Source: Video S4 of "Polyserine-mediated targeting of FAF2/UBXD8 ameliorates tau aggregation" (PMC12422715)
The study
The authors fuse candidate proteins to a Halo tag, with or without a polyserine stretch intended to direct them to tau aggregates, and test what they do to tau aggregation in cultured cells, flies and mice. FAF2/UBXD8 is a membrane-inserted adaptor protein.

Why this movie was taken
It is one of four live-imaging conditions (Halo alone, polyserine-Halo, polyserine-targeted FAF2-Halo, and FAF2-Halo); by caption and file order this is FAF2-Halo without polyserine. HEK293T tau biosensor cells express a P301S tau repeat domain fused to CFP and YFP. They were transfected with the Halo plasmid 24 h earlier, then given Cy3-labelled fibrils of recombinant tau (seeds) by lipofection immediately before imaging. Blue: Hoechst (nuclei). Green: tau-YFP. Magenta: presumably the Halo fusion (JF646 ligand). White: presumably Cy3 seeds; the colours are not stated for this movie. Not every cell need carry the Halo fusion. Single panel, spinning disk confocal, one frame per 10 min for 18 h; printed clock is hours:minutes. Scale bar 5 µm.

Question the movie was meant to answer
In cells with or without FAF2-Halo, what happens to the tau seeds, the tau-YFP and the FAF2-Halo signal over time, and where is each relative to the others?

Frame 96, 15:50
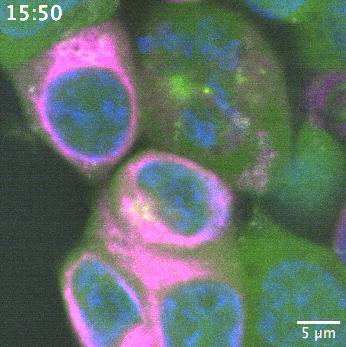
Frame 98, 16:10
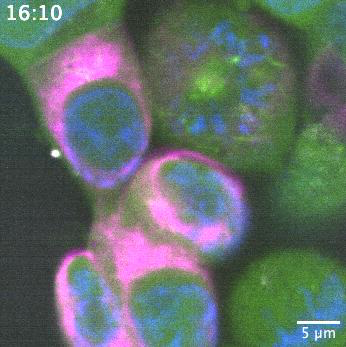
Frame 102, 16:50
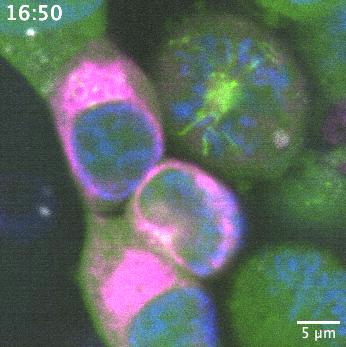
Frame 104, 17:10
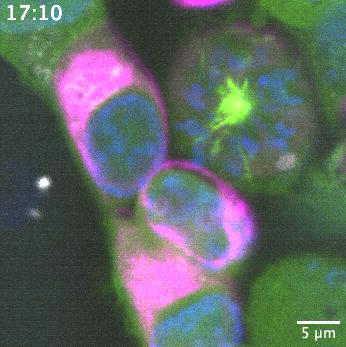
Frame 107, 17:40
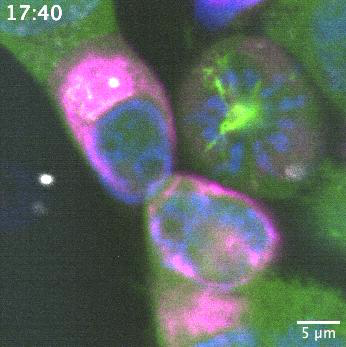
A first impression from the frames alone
A tau-YFP star occupies the centre of a chromosome rosette and no metaphase plate forms for over two hours. Frames: after nuclear-envelope breakdown at 15:50, a tau-YFP haze sharpens into a spiked core with rod-like chromosomes pointing toward it, and chromosomes remain scattered at 18:00. Established: the tau repeat domain binds microtubules, and a monopolar spindle gives this radial pattern. Inference: tau fibrils may occupy or bundle a spindle pole, block pole separation and keep the checkpoint active. Tau coating an otherwise abnormal spindle, an end-on bipolar spindle and light damage are alternatives.

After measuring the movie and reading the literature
Tau star inside a stalled dividing cell
In one of three dividing cells noticed in these movies, a bright spiked mass of tau appeared as division began, at the centre of a ring of chromosomes that did not line up for at least 130 minutes; whether the tau caused the delay is untested.

No spindle, pole or checkpoint marker and no unseeded control exists here, so cause and mechanism are untested. What is seen is one star in three mitoses noticed across four movies.

Late in Video S4 a large, Halo-low cell that had taken up tau seeds hours earlier enters mitosis. Chromatin condenses at 15:40 and the envelope is gone at 15:50. In that frame a tau-YFP haze appears among the chromosomes and within 40 minutes is a spiked core. Green above the diffuse level goes from about 1% of the local total to 8% at once, 20% at 16:30 and 29% at 18:00, an underestimate because of saturation. The first jump coincides with a large frame change, so some material may have moved into the plane, and the diffuse pool hardly falls. Chromosomes form a ring about 3.5-5.5 um from the star; no plate or anaphase is seen in 130 minutes. Chromosome arms do not measurably point at the star when pooled, although the test detects a synthetic rosette.

What is the star? A neighbour entering mitosis about ten minutes later has comparable or brighter diffuse tau but no star, though it is cut by the image edge and carries a few seed specks. In Video S2 a Halo-low cell with a compact aggregate enters mitosis with the aggregate in the opening of a chromosome horseshoe. So tau lies on the inner side of the chromosomes in two of two aggregate-bearing mitoses, and rays appear in one. The most economical inference is seeded tau gathered at a pole; soluble tau coating a monopolar spindle remains possible.

Does it stall division? Not shown. Completion was seen in none of three mitoses, and one of these has no star: the neighbour shows scattered chromosomes for about 80 minutes. It then flattens and may have finished out of view, and the S2 chromosomes could briefly be an early plate, so a general stall is not proven either. Strong light delays alignment and centrosome separation. Biosensor cells with aggregates have been filmed passing through mitosis.

The nearest paper opened shows excess soluble tau causing monopolar spindles through kinesin-5 in flies, and only enhancing that defect in HeLa cells. What is left as new is a seeded tau star at the centre of the ring, live, in one cell. The source text found does not mention it; the FAF2-Halo stills of Figure 4A stop at 14:40, and the S2 mitotic cell appears there without comment. Tubulin and pericentrin labelling in z-stacks, with mitotic length in seeded and unseeded cells at two light doses, would decide.

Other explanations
1. General delay from 18 h imaging of Hoechst-stained, lipofected cells, tau being a passenger (about 0.5 as main cause of the stall; compatible with the star being aggregate). For: completion was seen in 0 of 3 mitoses, one of them without a star; strong light prolongs mitosis and delays alignment and centrosome separation (PMC10620154). Against: light does not explain the star; dose unknown; the neighbour may have exited; S2 chromosomes form a bar-like mass in frames 102-105 that could be an early plate.
2. Soluble tau repeat domain coating an abnormal monopolar spindle, not aggregate (about 0.25). For: smooth aster-like haze in frames 96-98 and nearly constant diffuse level. Against: no haze in the one star-free mitosis; clumpy, persisting rays and separate clumps.
3. Bipolar spindle seen end-on, with tau on one pole (about 0.15). For: single plane. Against: ring for 130 min without a side view.
4. Aggregate formed earlier out of plane and brought into view by rounding (about 0.3 as a contribution to the jump; not exclusive). For: frame change at 96. Against: steady rise over the next eight frames.
5. Halo-FAF2 effect (below 0.05): Halo-low cell.
6. Display, splice or noise artefact (below 0.05): 14 consecutive frames.

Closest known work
Nearest: PMC4833329 (opened, passages): excess full-length human tau gives mitotic arrest with monopolar spindles in Drosophila via the microtubule-binding domain and kinesin-5 inhibition; in HeLa it enhances Eg5 knock-down, but tau alone gave no increase in monopolar spindles at the doses used. Same: tau and a one-pole-like chromosome ring. Left as new: a seeded, spiked tau mass at the centre of the ring, followed live in one cell.
PMC12934672 (opened, passages): same kind of biosensor cell; cells with cytoplasmic aggregates pass through mitosis and then form nuclear aggregates (about 20% of that class). Counts against a general block.
PMC9894937 (opened, passages): TauRD-YFP aggregates propagate with cell division; also against a general block.
PMC9934293 (opened, passages): mitotic interchromatin granules form after envelope breakdown and tau aggregates grow in association with them; round condensates, no star or stall in the passages read.
PMC10620154 (opened, passages): light prolongs mitosis and delays centrosome separation and alignment.
PMC5288216 (not opened, abstract opening only): loss of tau gives anaphase bridges.

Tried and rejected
Radial orientation of chromosome rods: not clearly above chance although the positive control worked; an earlier structure-tensor version showed nothing and had no positive control. Areas and lengths of a check: misread scale bar. Decline of diffuse tau as proof of recruitment: too small. S2 aggregate 'dissolving' at mitotic entry: 28.8 um2 at frame 98, 0.6 at 107, 14.4 at 109, non-monotonic, so focal movement is likely. Counting separate poles: foci cannot be named without a marker. A frame-by-frame census of mitoses in all four movies was not done.

